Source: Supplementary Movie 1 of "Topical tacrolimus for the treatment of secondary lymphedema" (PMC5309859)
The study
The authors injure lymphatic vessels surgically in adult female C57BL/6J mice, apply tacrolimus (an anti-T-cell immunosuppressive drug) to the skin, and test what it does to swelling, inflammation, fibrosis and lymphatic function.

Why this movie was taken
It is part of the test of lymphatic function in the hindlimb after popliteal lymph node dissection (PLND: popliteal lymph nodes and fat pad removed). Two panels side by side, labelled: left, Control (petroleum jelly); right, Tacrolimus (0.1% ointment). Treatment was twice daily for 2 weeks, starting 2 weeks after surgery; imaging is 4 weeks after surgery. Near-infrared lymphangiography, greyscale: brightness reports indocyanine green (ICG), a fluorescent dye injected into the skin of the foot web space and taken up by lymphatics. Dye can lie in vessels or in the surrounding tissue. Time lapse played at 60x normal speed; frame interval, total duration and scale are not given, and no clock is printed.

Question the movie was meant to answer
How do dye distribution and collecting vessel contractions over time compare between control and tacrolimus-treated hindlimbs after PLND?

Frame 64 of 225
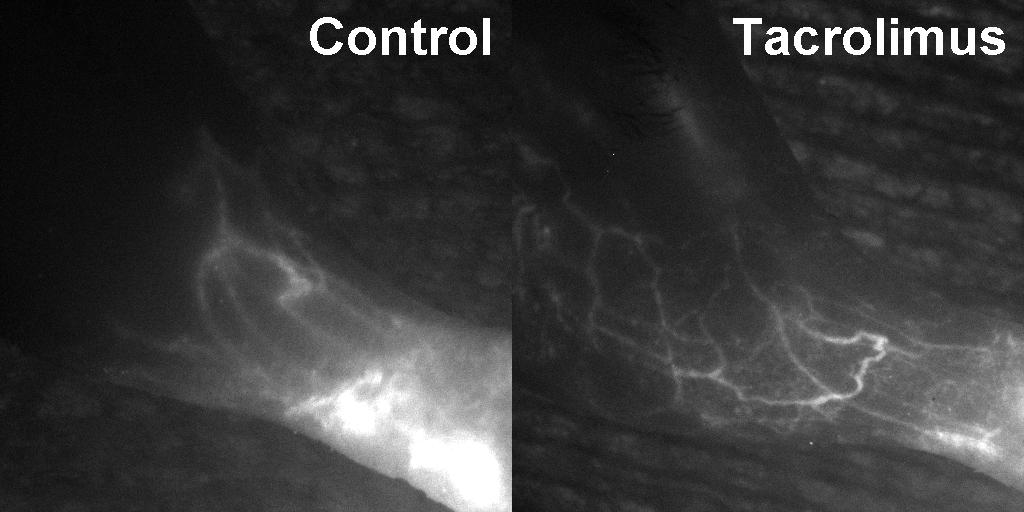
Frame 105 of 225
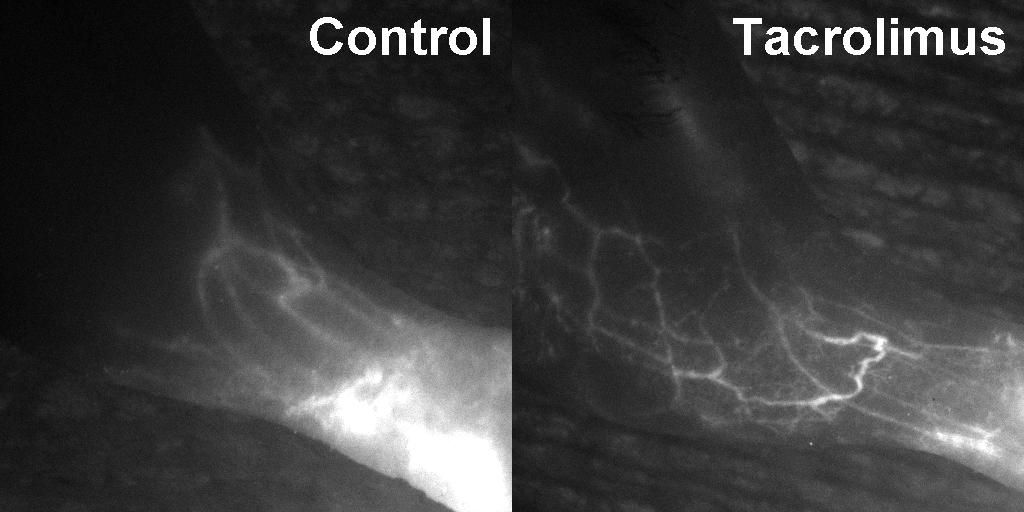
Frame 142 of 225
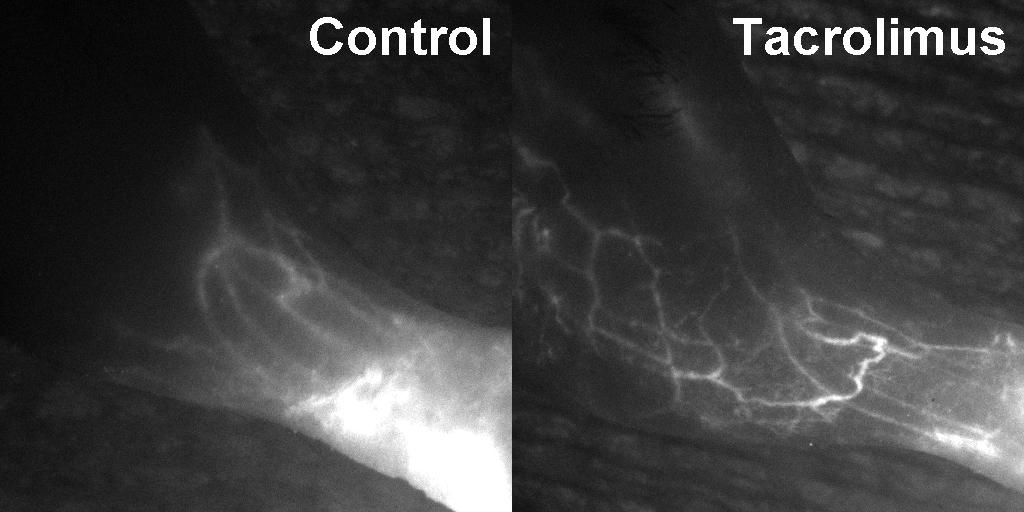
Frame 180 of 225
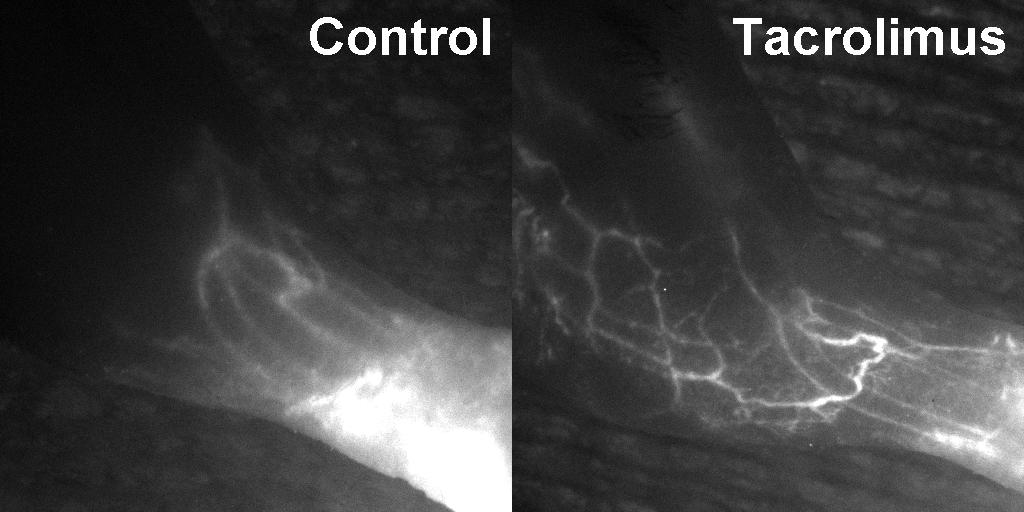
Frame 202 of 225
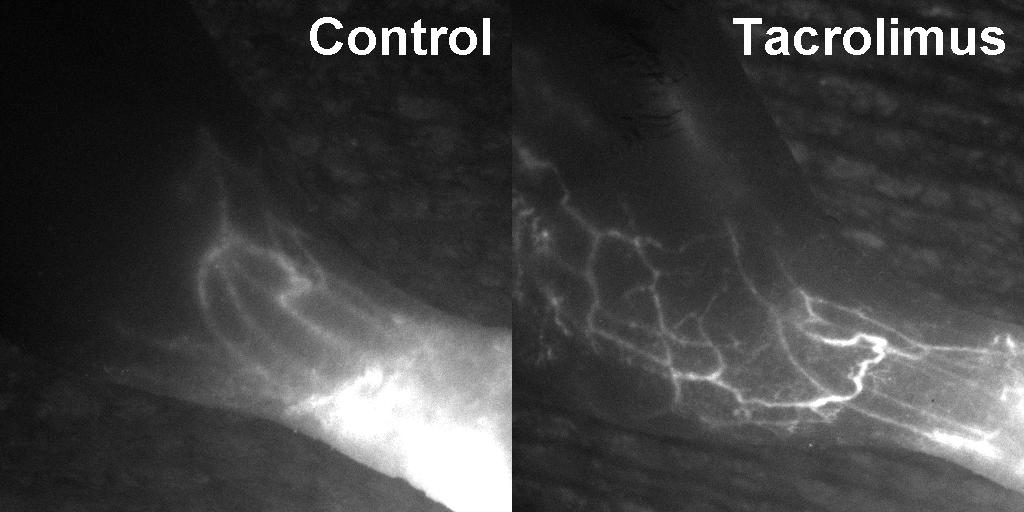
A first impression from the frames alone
Deep beats become sparser and then stop while the vessel stays full and distal load keeps rising. Seen: the segment empties near frames 36, 48, 63 and 86 (gaps of 12, 15 and 23 frames), then shows no strong beat to frame 225, although it stays filled and the saturated distal area keeps growing. Established: moderate stretch usually speeds lymphatic pacemaking, while excessive load or nitric oxide can depress it, and ICG itself has been reported to depress lymphatic pumping. Inference: the pump may fail through overload, iNOS-derived nitric oxide, deepening anaesthesia, or exposure to accumulating dye. The last would be a measurement artefact that worsens where drainage is poor and so could exaggerate the treatment difference. Four beats cannot establish a trend.

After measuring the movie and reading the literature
Untreated injured lymph vessel beats four times, then stops
In one untreated mouse leg after lymph node removal, one lymph-collecting vessel squeezes nearly empty four times in a single bout and then stays full and still for the rest of the recording; the cause cannot be told from this movie, and a very low, irregular or waning beat rate is the simplest account.

Collecting lymphatics pump by emptying and refilling. In the one PLND-control limb shown, the collector beyond the kink does so four times in 225 frames: at 36, 48, 63 and 86 it loses 71-81% of background-corrected contrast, then shows nothing to the end. Synthetic beats of 15% depth in the late record were recovered 96% of the time, and of 20% always. Drift and frame repeats do not explain it. The observation is confirmed for this vessel. A trend is not: three rising gaps are expected one time in six, and a silence this long anywhere has P=0.11 under random timing.

What decides the cause could not be tested: iNOS block, recorded anaesthesia, another tracer, pressure, or a second PLND-control limb.

Two facts change the reading. The vessel was also filled and silent in frames 1-35, where beats of 20% depth would have been found, and a neighbour beat once at frames 34-35. This is one bout between two silences. The last stroke was as deep as the first, so beat initiation is missing, not stroke depth. There was no step in distal dye at the stop and width was nearly flat, which gives overload little support, although contrast did rise through the bout. Dye exposure is weak too, since dye-filled tacrolimus vessels keep beating, but local dose differs.

An ordinary account fits most of it. The paper reports low frequency in these controls, and related work ties this to CD4 cells and iNOS. The nearest paper, from the same group (PMC4726274), found early pumping raised by positioning and dropped the first 10 of 30 minutes, at 8 s per frame. On that inferred clock, three of four beats precede minute 10. Two of two sham-control vessels tested also slow (p=0.016 and 0.042), without stopping. Against it: waning does not predict the first silence, one beat follows minute 10, and the treated panels do not clearly slow. A taper after dye arrival and irregular latency between similar beats are published.

On the inferred clock this segment beats about 0.13 times a minute, against about 0.8 plotted in Fig. 4e. The treated-to-control ratio is 10-21 fold in three segments and 3-8 in a fourth, depending on threshold, against about 3 plotted. The segment may be quieter than its group, or another vessel or window was counted.

Figs 4, 5 and S4, S7, S9 show no within-recording stop. What is left as new is one example, in one vessel of one animal.

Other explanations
Percentages are rough judgements about the stop itself.
1. Chance in an irregular slow vessel with no decline at all, about 15%: P=0.02-0.11. For: equal depth, irregular gaps.
2. iNOS/nitric oxide as trigger of the stop, about 10%; as a standing cause of the low rate it is plausible (iNOS-knockout mice 1.8-fold higher after PLND, PMC5958132). Nothing in the movie marks a change at frame 86. Not measured here.
3. Deepening anaesthesia alone, about 10%. The other limbs do not stop, but they are other animals; depth not recorded.
4. Overload or overstretch, about 8%. Against: no step in saturated area at frame 86; width nearly flat. But contrast had risen from 15 to 23 over the bout, which is in the rival's favour, and pressure is unmeasured.
5. ICG effect, about 6%. Isolated vessels are inhibited dose-dependently (Gashev 2010, cited in PMC3744037). Against: dye-filled tacrolimus vessels keep beating; the control was silent at first too. Local dose differs, so not excluded.
6. Beats of the same depth hidden by haze, under 1%. Beats shallower than 10% remain possible.

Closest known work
Nearest: PMC4726274 (opened; same group, 2016). Same: hindlimb ICG, 8 s frames for 30 min, early pumping augmented by positioning, first 10 min dropped. Differs: obesity, not PLND; no stop described in the passages read. Left as new: only one example of a bout followed by a long filled silence in a PLND control.
PMC5958132 (opened; 2018): PLND lowers packet frequency, less so without CD4 cells or iNOS; no within-session course in the passages read.
PMC3744037 (opened; 2013): packet frequency highest around dye arrival, then a lower steady state in rat tail; nitric oxide donor lowers it. A taper, not a stop.
PMC5147819 (opened; 2016): contractions alike in size but separated by inconsistent latency in vivo and in a noise-triggered model.
PMC6639358 (opened; 2019): pump decline after injury over days to months, not within a session.

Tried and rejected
Haze hiding later full beats: rejected. Drift or spliced frames: none. Distension or a load step at the stop: not seen.
First control count of 11 beats used a window-scaled threshold that picked up noise; a fixed threshold gives 4. Going the other way, a low prominence threshold of 1.5 gives 8 in the control, with 4 late; at 2.4 it gives 5, with 1 late; these are near noise (SD 0.48), 4.0 leaves the four deep dips.
My earlier single tacrolimus count (65-66) and 16-fold ratio are withdrawn in favour of the threshold range in a check. Rising tacrolimus counts at fixed threshold partly reflect growing amplitude; with local scaling the two upper vessels are roughly constant. Beats every 2-3 frames are near the sampling limit. At the highest threshold the lower tacrolimus segment also has a gap of 94 frames, where its modulation is small, so apparent gaps depend on signal size.
Small local dips at frames 83 and 132 in one short section were not full beats. A median filter missed fast beats in other panels and was kept only for the slow control.

